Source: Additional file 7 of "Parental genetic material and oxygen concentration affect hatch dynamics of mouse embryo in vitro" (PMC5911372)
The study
The authors culture mouse (B6C3F1) preimplantation embryos, either fertilized or parthenogenetic (oocytes activated with SrCl2 and cytochalasin D, with no sperm), and test whether oxygen level, parental genetic material and the integrity of the zona pellucida (the glycoprotein shell around the embryo) influence hatching, the escape of the blastocyst from this shell.

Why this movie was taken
Sperm penetration breaches the zona of a fertilized embryo, whereas a parthenogenetic embryo has an intact one. Here a hole was drilled in the zona of mature oocytes with a blunt 5 µm pipette on a Piezo micromanipulator, to mimic the sperm breach, before parthenogenetic activation and culture in 20% O2. For live imaging, un-hatched blastocysts cultured for nearly 96 or 120 h were placed four to a 2 µL drop under oil at 37 °C on a Zeiss inverted microscope. The images are greyscale; no fluorescent marker is mentioned. Frame interval, exact start time and scale are not given.

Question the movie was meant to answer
Does an artificial hole in the zona influence whether, where and how a parthenogenetic embryo leaves it?

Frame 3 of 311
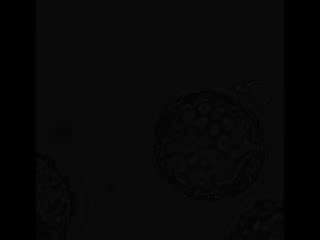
The system is a mouse parthenogenetic blastocyst, still inside its zona pellucida, the glycoprotein shell it must leave before it can implant. The trophectoderm, an epithelium sealed by tight junctions, surrounds the inner cell mass and a blastocoel. In mouse blastocysts generally, trophectoderm Na+/K+-ATPase moves sodium inward, water follows, and the swelling cavity stretches and thins the shell. Secreted proteases and cell contractility probably help, and leaks through the epithelium cause periodic collapses. A fertilized embryo's zona carries the sperm's breach. This embryo had no sperm, so a drilled hole of roughly 5 µm stands in for it, and the question is whether that weak point sets if, where and how the embryo gets out.

The central embryo is round and appears to fill its shell, with cells pressed close to the rim, as expected of an expanded blastocyst. The mottled cells across its face do not let me place the inner cell mass or the cavity edge. A small, faint outline sits just outside the shell on one side; it could be trophectoderm starting through the hole, or extruded material, and later frames must decide. The bulk of the embryo is still enclosed. Parts of two neighbours are also in view. This very dim, compressed frame hides the hole itself.

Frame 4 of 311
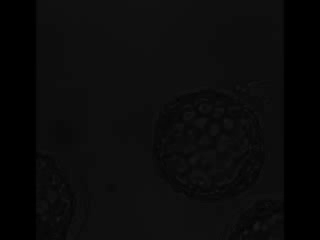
The blastocyst has not measurably moved, swelled or collapsed over this single frame step. The brightening is the recording fading in, not a change in the embryo, but it shows more of the anatomy.

An inner contour now runs inside the outer rim, most clearly along a stretch about a quarter-turn from the faint external outline, where the layer between the two is thickest and granular. This is probably the blastocoel boundary, with the thicker crescent perhaps holding the inner cell mass pressed against the wall, although an obliquely viewed trophectoderm and zona could look similar. The rounded units across the face are plausibly trophectoderm cells seen from above, or vesicles within them.

The small outline outside the shell stays in the same place and keeps its shape, so it is a real structure. Whether it is joined to the trophectoderm through the drilled hole is still unresolved, and nothing is yet seen passing out.

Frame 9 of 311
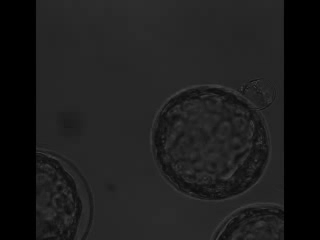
The blastocyst is expanded and its trophectoderm is pressed against a thin, round zona, so fluid pressure is probably holding the epithelium against the shell. The neighbour to one side still has a gap between its cells and its zona, so it fills its shell less completely.

The outside structure now reads as a rounded, thin-walled, mostly clear vesicle with granular material along part of its edge. A small trophectoderm outgrowth squeezed through the drilled hole and inflated beyond it is the likeliest explanation. No neck is visible, however, and its outline overlaps the zona, so an attached, extruded vesicle is not excluded. It was already there at the start, and the better-lit view does not establish growth since then.

The thick granular crescent remains a plausible inner cell mass site, about a quarter-turn from the vesicle. The embryo's bulk is still enclosed.

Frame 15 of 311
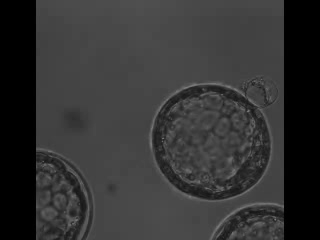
The neighbouring blastocyst is expanding within its zona: its trophectoderm advances outward over several frames while the shell ends where it began, so the gap between them narrows to a thin strip. The most likely cause is fluid refilling the blastocoel after a partial collapse, driven by ion pumping and retained by tight junctions, although no collapse was seen.

The central blastocyst is swelling too. It was already pressed against its zona, and embryo and shell now widen together by about 2%, so its cavity pressure is probably stretching the shell elastically. Its rounded units look like a sheet of packed cells, probably trophectoderm seen face-on. The granular crescent has become less distinct as the inner contour has rounded, which weakens my placement of the inner cell mass there.

The external vesicle keeps about the same size but shifts slightly outward with the swelling wall, and its granular material now curves around a clear compartment facing the embryo. That would fit cytoplasm surrounding fluid in a trophectoderm outgrowth, but rotation or a focus shift could also expose it. A connection through the drilled hole remains unproven.

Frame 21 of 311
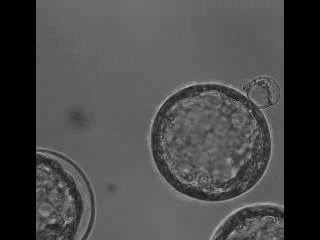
The neighbouring blastocyst has reversed its expansion and is partly deflating: its trophectoderm draws away from the zona in uneven steps, reopening a broad fluid-filled gap while the shell stays round and does not shrink with it. The likeliest cause is blastocoel fluid escaping through a brief failure of the epithelial seal, perhaps helped by actomyosin contraction, although neither leak nor contraction is directly visible. Following the earlier swelling, this points to a pulsing cavity pressure; in cultured mouse blastocysts, such cycles are common. The change in its cell pattern may be folding, though some could be refocusing.

The central blastocyst does not collapse with it, so the two are not pulsing in step. It goes on stretching its shell, gaining nearly another 2% in diameter, so its own epithelium is probably still well sealed.

Its external vesicle remains inflated, shifts slightly farther outward and shows its clear compartment more sharply, but gains no obvious size. It still touches the zona without a visible neck, so neither hatching through the drilled hole nor a merely attached vesicle is established.

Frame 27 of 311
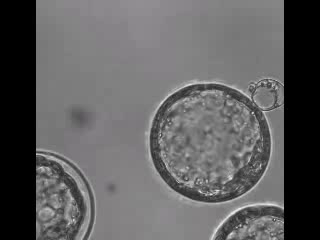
The neighbouring blastocyst is partly refilling again. Its trophectoderm moves outward early in the interval, narrowing the gap to an unchanged zona, then stalls short of the shell. Renewed sodium-driven water entry behind a resealed epithelium would explain this, and expansion, retreat and re-expansion strengthen the pulsing interpretation. The scalloped outline suggests its cells are still rounded rather than stretched flat.

The central blastocyst keeps gaining pressure: its outer diameter rises about 2% again, the same pace as in the last two intervals, and its dark wall thins as the inner contour moves outward. Steady growth of shell and epithelium together fits continuous pumping with little leakage. The thick granular crescent is distinct again, restoring it as a plausible inner cell mass site.

The external vesicle keeps its size while its clear compartment becomes rounder. It moves mainly along the shell and a little farther out. A bright granule just inside the zona shifts the same way, so vesicle and embryo may be turning slightly together. That favours attachment, but does not prove passage through the drilled hole.

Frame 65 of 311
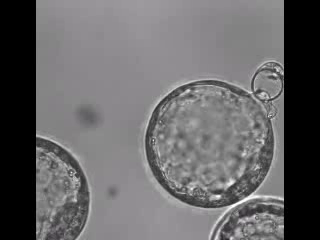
The central blastocyst has begun to push out of its zona beside the external vesicle, while its blastocoel pressure apparently keeps rising. Its diameter grows about 6–7%, roughly a fifth in volume if it stays spherical, and its wall thins, as expected when ion-driven water entry stretches trophectoderm and shell together. At the vesicle's base the dark rim is interrupted, and rounded, pale lobes bulge through, first small and then clearer; these are probably trophectoderm. The vesicle is displaced outward and its clear compartment enlarges, strengthening the idea that it belongs to the outgrowth, though continuity is unseen. The drilled hole is the likely exit, but a local rupture could look similar.

The granular mass stays about a quarter-turn from this exit, now with a sharp cavity-facing edge, so the inner cell mass reading strengthens.

One neighbour refills until its gap closes; another shrinks abruptly from its shell, then slowly re-expands. They pulse independently, while the central embryo expands without visible collapse.

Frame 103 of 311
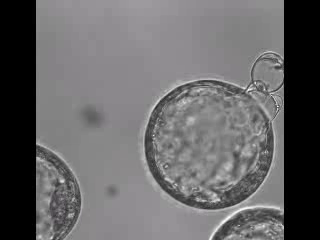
The central blastocyst is herniating through a widening breach in its zona, and it does so in pulses. Twice, near frames 71 and 89, its diameter falls by 2–3% between successive frames, the pale lobes flatten and the vesicle sinks back toward the shell; each time the embryo refills over about 15 frames and the lobes rise again, ending as a broad dome. The probable cause is a brief leak through the stretched trophectoderm, perhaps with contraction, followed by resealing and sodium-driven refilling. Because the lobes deflate and swell with the body, they are probably trophectoderm backed by blastocoel fluid. The shell narrows with each drop, so it is still recoiling elastically.

The interruption in the dark rim ends about a third wider, although the enclosed body gains only about 1% in diameter overall. The two drops explain part of that small gain, and diversion of fluid into the outgrowth may explain the rest. The vesicle is carried farther out and stays inflated through both drops, which argues against an open connection with the cavity; a small lobe overlaps its base, which favours attachment to the outgrowth.

The probable inner cell mass stays about a quarter-turn from the exit, so mural trophectoderm is likely leading. Exit where the vesicle stood from the start fits the drilled hole, though the hole itself remains unseen.

The lower neighbour refills against its zona and stays expanded. The other neighbour shifts back and forth, too cropped to separate pulsing from displacement.

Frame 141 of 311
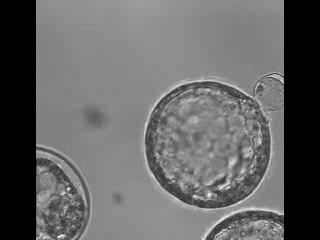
The central blastocyst has lost pressure twice more, and the second loss draws its herniation back through the zona. Near frame 107 its diameter drops about 2–3% in one frame step, the pale lobes shrink and the vesicle falls against the shell; refilling then raises the lobes again. Near frame 123 a larger drop, about 4%, withdraws them, and the trophectoderm rounds up and pulls from the shell near the exit before slowly recovering about half the lost diameter. Fluid probably escaped through a strained epithelial seal, perhaps with actomyosin contraction, and pumping then restored volume. The shell ends 2–3% narrower than when the interval began, and its rim looks nearly continuous at the exit, so the opening was at least partly elastic and pressure has not yet committed the embryo to escape.

The external vesicle swings back against the zona but stays inflated throughout. That again argues against an open connection with the blastocoel, although it may still be tethered to the retracted cells.

One neighbour is displaced, then deflates in steps over about 20 frames until a wide gap stands inside its zona, and begins to refill; its probable inner cell mass becomes crumpled. The lower neighbour stays expanded, so these pressure cycles remain individual to each embryo.

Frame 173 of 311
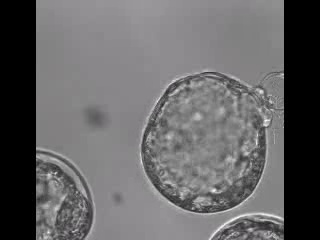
The central blastocyst re-expands, then probably forces its zona open much more widely. Its diameter first rises about 4%, slightly past its size before the collapse, consistent with continued ion-driven water entry behind a resealed trophectoderm; no sudden drop interrupts this climb. Small pale lobes re-emerge at the same exit and push the vesicle outward, so the earlier opening remained a weak point. Then, in the last frame step alone, the round body lengthens by about 7% and narrows by about 5%. A thin-walled dome now spans the side between the lobes and a new shoulder, while the thick dark rim persists below. The speed suggests the shell gave way, perhaps along a split extending from the exit, letting mural trophectoderm bulge out, but the torn edge is not resolved and a deformed, intact shell remains possible.

The probable inner cell mass stays at the still-enclosed end. The lower neighbour suddenly shrinks from its zona and begins refilling, while the other partly re-expands and shows a compact probable inner cell mass.

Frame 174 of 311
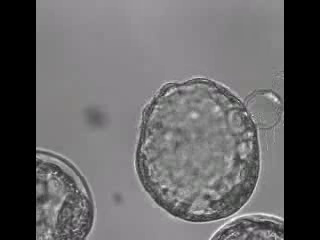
The central blastocyst abruptly changes shape and position within a single frame, most simply because tension in its wall is being redistributed as the zona yields. It shifts as a whole while its neighbours stay put, and it lengthens about 2% more at nearly constant width, so there is no sign of a major collapse. The formerly smooth dome at the end opposite the probable inner cell mass becomes scalloped, with an indentation and a second small shoulder. These could be trophectoderm bulges emerging past a split edge, or folds in a slackened shell; a torn edge is still not resolved.

The pale lobes at the original exit disappear from the outline, and a continuous rim now faces the vesicle. They have probably withdrawn or rotated out of view, so a widened opening at that site is less secure than I suggested. The intact, round vesicle travels with the embryo and settles against it, supporting a tether but not a shared cavity.

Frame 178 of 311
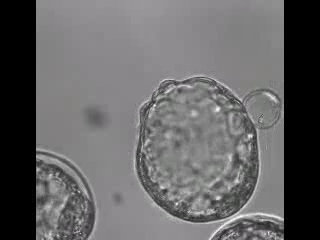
The central blastocyst is probably letting trophectoderm bulge farther out where its covering has yielded, opposite the probable inner cell mass and away from the original exit. The two small shoulders there hardly change at first, then round outward and become more distinct, with a sharper notch between them and a fine curved line running inward beneath it, perhaps a cell boundary. Because the bulges grow while the embryo's length and width hold steady within about 1%, local outward pressure fits better than a slackening, folding shell. Blastocoel pressure therefore seems to be maintained, with cells pushing between stiffer or still-covered stretches. I cannot see a torn zona edge, so a split remains an inference.

The external vesicle stays inflated against a continuous rim, and no lobes re-emerge beside it. The bulging now seen is away from the vesicle, but lobes carried out of the focal plane would be missed, so whether one opening serves both sites is undecided, and so is its link to the drilled hole. The neighbours show no clear expansion or collapse.

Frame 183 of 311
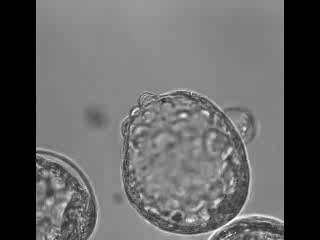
The central blastocyst is rolling as its bulges continue to round up, while blastocoel pressure appears to hold. It turns in two quick steps separated by a near pause: a rounded cell beside the vesicle's base moves inward across the embryo's face, and the vesicle slides partly over or under the body and defocuses. The embryo shortens about 1% and widens about 3%, small enough to come from the turn, so there is no collapse. Uneven pushing from the outgrowth or contact with the lower neighbour could drive the roll.

Opposite the probable inner cell mass, now a compact dark wedge, three clear, thin-walled lobes stand where I counted two shoulders. Their roundness favours trophectoderm blebs or cell bulges over folds in the zona, though some may have turned into view.

Because the embryo rolls, the vanished lobes beside the vesicle may simply have left the focal plane, so one opening could still serve both sites. The side neighbour refills slightly.

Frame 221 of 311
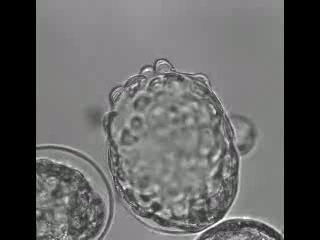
The central blastocyst is now probably hatching in earnest, its mural trophectoderm leading out through a wide opening. The three lobes persist and grow as others appear on both flanks, so protruding cells fit better than brief blebs. Excluding the lobes, the body lengthens about 10%, with little widening of the enclosed part. Late in the interval the trophectoderm also draws away from the far end, leaving an empty crescent inside the zona. Elongation with that retreat favours the embryo moving outward over simple swelling or collapse, probably driven by cavity pressure and perhaps by cell contraction.

The outline now kinks beside the vesicle, perhaps at the zona's margin. The vesicle stays there while cells advance past it, so the opening may reach the original exit; this fits the drilled hole without proving it, and weakens the vesicle's tie to the leading cells.

The probable inner cell mass remains enclosed but looks looser. The side neighbour refills, then collapses sharply inside a round zona; the lower one stays expanded.

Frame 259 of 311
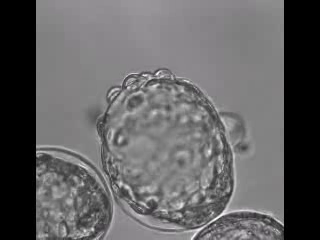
The central blastocyst pushes slightly farther out, then deflates sharply and slowly refills, so hatching stalls without being undone. At its longest, near frame 227, the leading end reaches beyond its earlier position; in the next frame step the embryo shrinks abruptly, both ends pulling in, and within a few frames the far end settles back toward the shell. The net loss is about 15% of its length, mostly at the leading end, and the embryo then recovers roughly 40% of it. The fast fall and slow return fit blastocoel fluid leaking through a strained trophectoderm, perhaps aided by contraction, followed by sodium-driven refilling after resealing.

The shrinkage bares the shell along one flank, from the far end up to just below the vesicle, where its outline stops; this is probably the edge of the opening. Several leading lobes persist through the collapse, though one flank lobe smooths away, so they are probably protruding cells held outside the zona. A narrower crescent at the far end remains as volume returns, suggesting the opening or adhesion retains some outward progress.

With the collapse the vesicle blurs, looks smaller and shows a granule at its edge; partial deflation or rotation could explain this. The probable inner cell mass is still enclosed and compact again. The side neighbour nearly refills its zona.

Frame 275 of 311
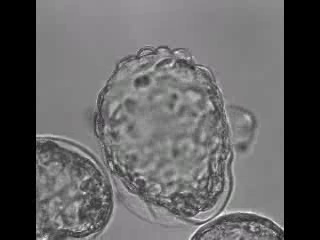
The central blastocyst is now sliding out of its zona, carrying its probable inner cell mass last. It advances slowly as its blastocoel refills, then jumps outward in the final frame step. Over the interval its leading end gains about three times as much ground as the inner cell mass end, so the body lengthens about 9% with little change in width. Renewed cavity pressure probably drives this, with trophectoderm contraction and released friction at the opening possibly helping; sudden escape from a snag would fit the jump.

The inner cell mass end becomes a narrower cone and peels from the shell, leaving a second gap beside it. The zona behind it is slack and creased, evidence that it no longer bears pressure.

The shell's edge now stands out as a step just below the vesicle, so the opening reaches very near the original exit, strengthening but not proving the drilled-hole link. The vesicle looks rounder and sharper again, making lasting deflation unlikely. The side neighbour is displaced alongside without obvious collapse.

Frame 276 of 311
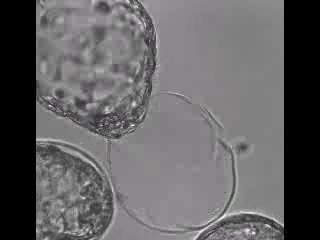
The blastocyst is now outside its zona, having slipped out whole within a single frame step, with the probable inner cell mass still forming the narrow trailing end. That end travels about one embryo width in the step. The two neighbours barely change, so a long unrecorded gap is unlikely. Once the widest part clears the opening, friction should drop sharply, and stored tension in the trophectoderm and stretched shell could eject the rest. The visible body stays broad and thick-walled, so it probably kept its blastocoel, although part is out of view.

The zona left behind is empty, thin and rounded, its creases mostly relaxed. Its rim is interrupted where the vesicle stood, with overlapping free ends like lips of a tear, and the side hidden by the embryo may be open too. This is the clearest evidence yet that a split reached the original exit, though the drilled hole remains inferred. A thin line still joins the trailing tip to the shell outline, so complete detachment is not shown.

The clear vesicle is gone and only its dark granule stays beside the break; it may have burst or left with the embryo.

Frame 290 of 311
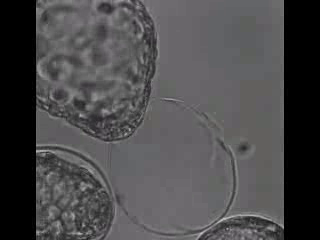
The hatched blastocyst stays outside its zona and holds its volume, while its trailing end relaxes. Within its visible part, the body shows no collapse. The probable inner cell mass tip, narrow and ragged after the exit, gradually becomes blunter and smoother, as expected if cells squeezed by the opening respread under surface tension and remaining blastocoel pressure.

A straight, thin double line still runs from this tip to the zona. It is most simply the shell's torn margin seen edge-on, though a stretched strand of cell material is possible. The empty zona stays round, shortens only slightly, and its overlapping lips lie closer together, probably by elastic recoil. It does not reseal, and the dark granule stays beside the break.

The side neighbour's trophectoderm slowly withdraws from an intact zona, widening the gap, so it is probably losing cavity fluid or contracting, without the sudden collapse seen before.

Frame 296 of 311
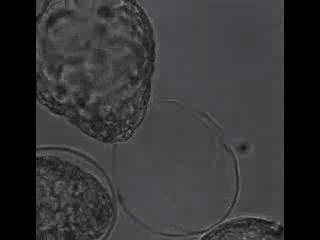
The hatched blastocyst is settling outside its zona, with no sign of re-entry or a major collapse. Its right flank, the one facing open medium, draws in by only about 1–2%, and a curved outline on its opposite upper side comes into view. That could be a slight loss of blastocoel fluid, mild contraction or a small turn. The recording is fading out, so the darker cells do not indicate a change in their health. A smoother inner contour now sets the cavity off from the granular wedge at the trailing end, which keeps that wedge the best candidate for the inner cell mass.

The thin line from this tip now runs in a continuous curve into the shell wall, favouring a zona margin over a strand of cells. The empty zona stays open and round, held by its own elasticity.

The side neighbour's trophectoderm withdraws slightly further from its intact zona, so its slow deflation continues. The lower neighbour remains expanded.

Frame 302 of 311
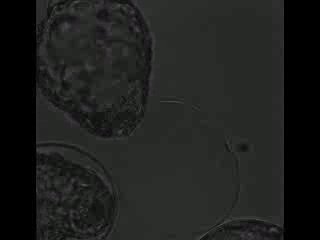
The hatched blastocyst probably contracts slightly outside its zona. Its trailing end and the flank facing open medium draw inward by a few percent, features near its leading end shift the opposite way, toward the centre, and more of the leading outline enters view. Shrinkage from both ends fits a small loss of blastocoel fluid or trophectoderm contraction better than simple drift, though a turn could contribute. The retreat shows mainly in the last frame; heavy compression may have delayed it, so its speed is uncertain. The cavity stays broad, so this is no major collapse, and freed from the shell the embryo may still be pulsing.

The empty zona keeps its open, round outline and the granule stays beside the break. Parts of the wall vanish only because the recording is fading out, not because the shell dissolves, and attachment to the trailing tip can no longer be judged.

The side neighbour remains partly deflated inside its zona, with a rounded mass, possibly its inner cell mass, now distinguishable within it; the lower neighbour remains expanded.

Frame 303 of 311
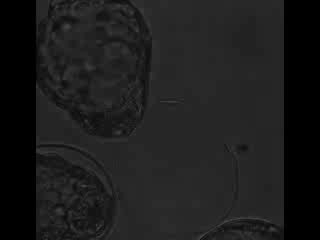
The hatched blastocyst does not measurably change over this single frame step: the flank facing open medium and the trailing tip keep their positions. The slight contraction seen just before has therefore neither continued nor begun to reverse, and a step this short in so dark a picture cannot show which comes next. The cavity stays broad, so there is no major collapse, and the dark trailing wedge remains the best candidate for the inner cell mass. A curved boundary within the body may be a trophectoderm cell border or shallow fold.

The empty zona's remaining visible wall and the granule beside the break stay in place. The side neighbour remains partly deflated inside its shell and the lower one expanded, so neither shows a new pressure cycle.

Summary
A blastocyst leaves its zona by coupling a pressurised cavity to a shell that can yield. In mouse blastocysts generally, trophectoderm pumps sodium inward, water follows, and tight junctions hold the fluid. The movie gives no clock, so times are frames. The central embryo began expanded and enclosed, with a clear vesicle already outside its shell, and swelled steadily, by about 13% in diameter from frame 9 to 65. Pale lobes, probably trophectoderm, bulged beside the vesicle. Sudden small deflations of 2–3% in diameter (near 71, 89 and 107) flattened them and refilling raised them again; a larger one (near 123) drew them back. After re-expansion past its former size it lengthened abruptly in single steps (172–174), probably as the zona yielded. It rolled (178–183), and protruding lobes led outward by frame 221. A sharp deflation at 227–228 cost about 15% of its length without undoing its progress. Refilling preceded a jump outward (275) and exit within one frame step (276), with the probable inner cell mass last. The empty zona stayed open while the embryo contracted slightly (by 302). Neighbours pulsed independently and were not seen to hatch.

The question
The movie answers partly. Whether: this embryo, presumably drilled as the background describes, hatched completely (275–276), but one embryo cannot show the hole was the cause: in the study's companion movie an undrilled parthenogenote also hatches. The neighbours, partly out of view and of unstated individual treatment, did not visibly hatch. Where: the first lobes emerged beside the vesicle (from about 44–50, clear by 65–103), and the final tear reached very near that site (275–276). This fits the drilled hole, but the hole was never resolved, and rolling makes the comparison of sites insecure. How: small, reversible herniation gave way to a wide opening and whole-body escape, not squeezing through a 5 µm channel (173–276). The companion movies show one embryo each: the fertilized one emerges slowly through a narrow opening as a figure of eight, and the undrilled parthenogenote swells and then slips out whole over a broad front, with no earlier local herniation that I could see. This embryo combines an early local bulge, as after a breach, with a sudden broad exit like the undrilled one. A pre-existing weak point that tears under pressure is the likeliest reading.

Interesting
First, a vesicle stood outside the zona from the start, stayed inflated through four early deflations that flattened the lobes beside it, and was gone at exit. It may be a sealed piece of trophectoderm or cytoplasm extruded through the hole; in a companion movie, drilled embryos in pure water extrude round balls of cytoplasm, a harsher test. I am moderately confident it had no open link to the cavity. Membrane labelling, a nuclear stain and dye injected into the blastocoel would test this.

Second, the trophectoderm opposite or lateral to the probable inner cell mass led, and that mass left last. Mural cells may yield more easily, or the hole's position may decide; in undrilled CD1 mouse blastocysts the hatching site varies widely relative to the inner cell mass [PMC7015891]. The order is fairly secure, its cause is not. Drilling holes at mapped positions in embryos with labelled inner cell masses would separate these.

Third, deflation reversed the early herniation but not the later one, although the later one was larger. This suggests hatching becomes irreversible once the opening is wide enough or cells grip its edge. It is tentative, from one embryo. Labelling the zona and deflating blastocysts by micropipette at different stages would test it.

